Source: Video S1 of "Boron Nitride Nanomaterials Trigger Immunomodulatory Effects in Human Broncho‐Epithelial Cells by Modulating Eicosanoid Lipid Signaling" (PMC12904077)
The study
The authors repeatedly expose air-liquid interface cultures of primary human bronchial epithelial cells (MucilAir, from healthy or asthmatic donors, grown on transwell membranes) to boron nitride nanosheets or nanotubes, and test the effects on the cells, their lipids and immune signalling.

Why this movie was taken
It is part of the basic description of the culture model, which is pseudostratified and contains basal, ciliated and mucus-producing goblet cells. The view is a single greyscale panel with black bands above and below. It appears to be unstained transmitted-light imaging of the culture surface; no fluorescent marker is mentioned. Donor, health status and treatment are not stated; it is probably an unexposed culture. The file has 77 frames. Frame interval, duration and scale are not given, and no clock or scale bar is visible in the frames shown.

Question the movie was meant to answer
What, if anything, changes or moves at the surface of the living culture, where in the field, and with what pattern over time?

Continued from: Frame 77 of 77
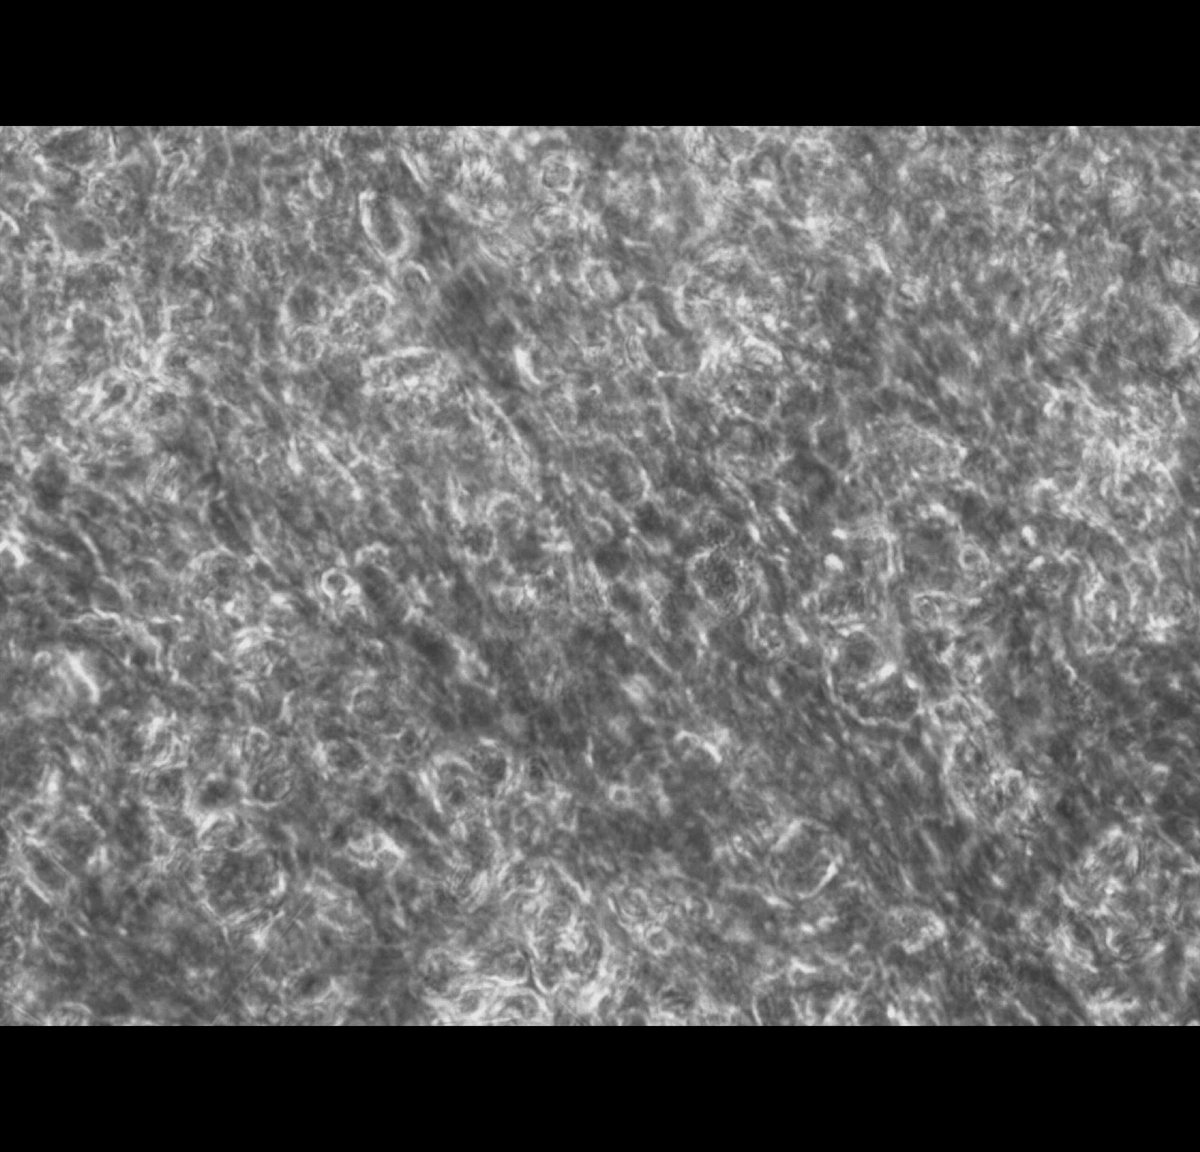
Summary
This reconstructed human airway lining depends on division of labour: basal cells renew the layer, goblet cells secrete mucins, and ciliated cells use dynein-driven bending to move mucus off the surface. From frame 1 to 77 the epithelium stayed confluent; no cell visibly rounded up, detached or changed neighbours. At many sites, together about a third of the field, its surface moved in a steady rhythm that is best explained by ciliary beating, although no marker identifies the cilia. A tip beside the fan of lines returned about every 5.2 frames, bodies on the oblique grain in the middle every 3.1 frames, a broad patch between them every 2.9 frames, and others every 3.7 to 4.3 frames; a few sites took 9 to 11. Each rhythm was stable and did not fade. Moving bodies returned to the same place, and refractile bodies between the patches never moved, so no mucus or debris was carried across the cells. The frame interval is unknown, so these rates cannot be converted to hertz, and beats faster than half the frame rate would appear slowed.

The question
The movie answers this well for place and pattern. The cell layer does not move; what moves is the surface, in patches from about one cell to several cells wide, each with its own rhythm. The motion is too fine for the widely spaced frames above and shows best in consecutive frames of single sites, for example 1–12, 19–30 and 66–77. Different steady rhythms side by side rule out vibration, focus drift or compression as the cause. Within some patches timing shifts gradually, but no wave crosses the field. True beat frequency, the direction of the effective stroke, and activity in out-of-focus areas remain unknown.

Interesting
1. Neighbouring patches beat at different steady rates. Each may be a set of ciliated cells sharing a rate; undersampling could distort the apparent spread. Untreated MucilAir cultures elsewhere averaged 15–28 Hz (PMC9962067). Confidence in the rhythms is high, in the true rates low. Recording the same field at 100 frames per second or more would settle it.

2. Beating moves nothing visible. Surface mucus may be tethered, thin or unmarked, or opposing strokes may cancel. Absence of visible transport is clear; the reason is not. In other MucilAir cultures beads, where they moved, went in circles (PMC9962067). Tracking added beads before and after an apical wash, with mucin staining, would test this.

3. The stroke axis at most strong sites lies roughly along the oblique grain, and part of the grain itself beats. Leaning ciliary tufts or mucus strands drawn along the stroke could explain both. Confidence is moderate for the axis, low for the cause. Confocal sections stained for acetylated tubulin, mucins and basal feet in the same field would show whether ciliary polarity follows the grain.

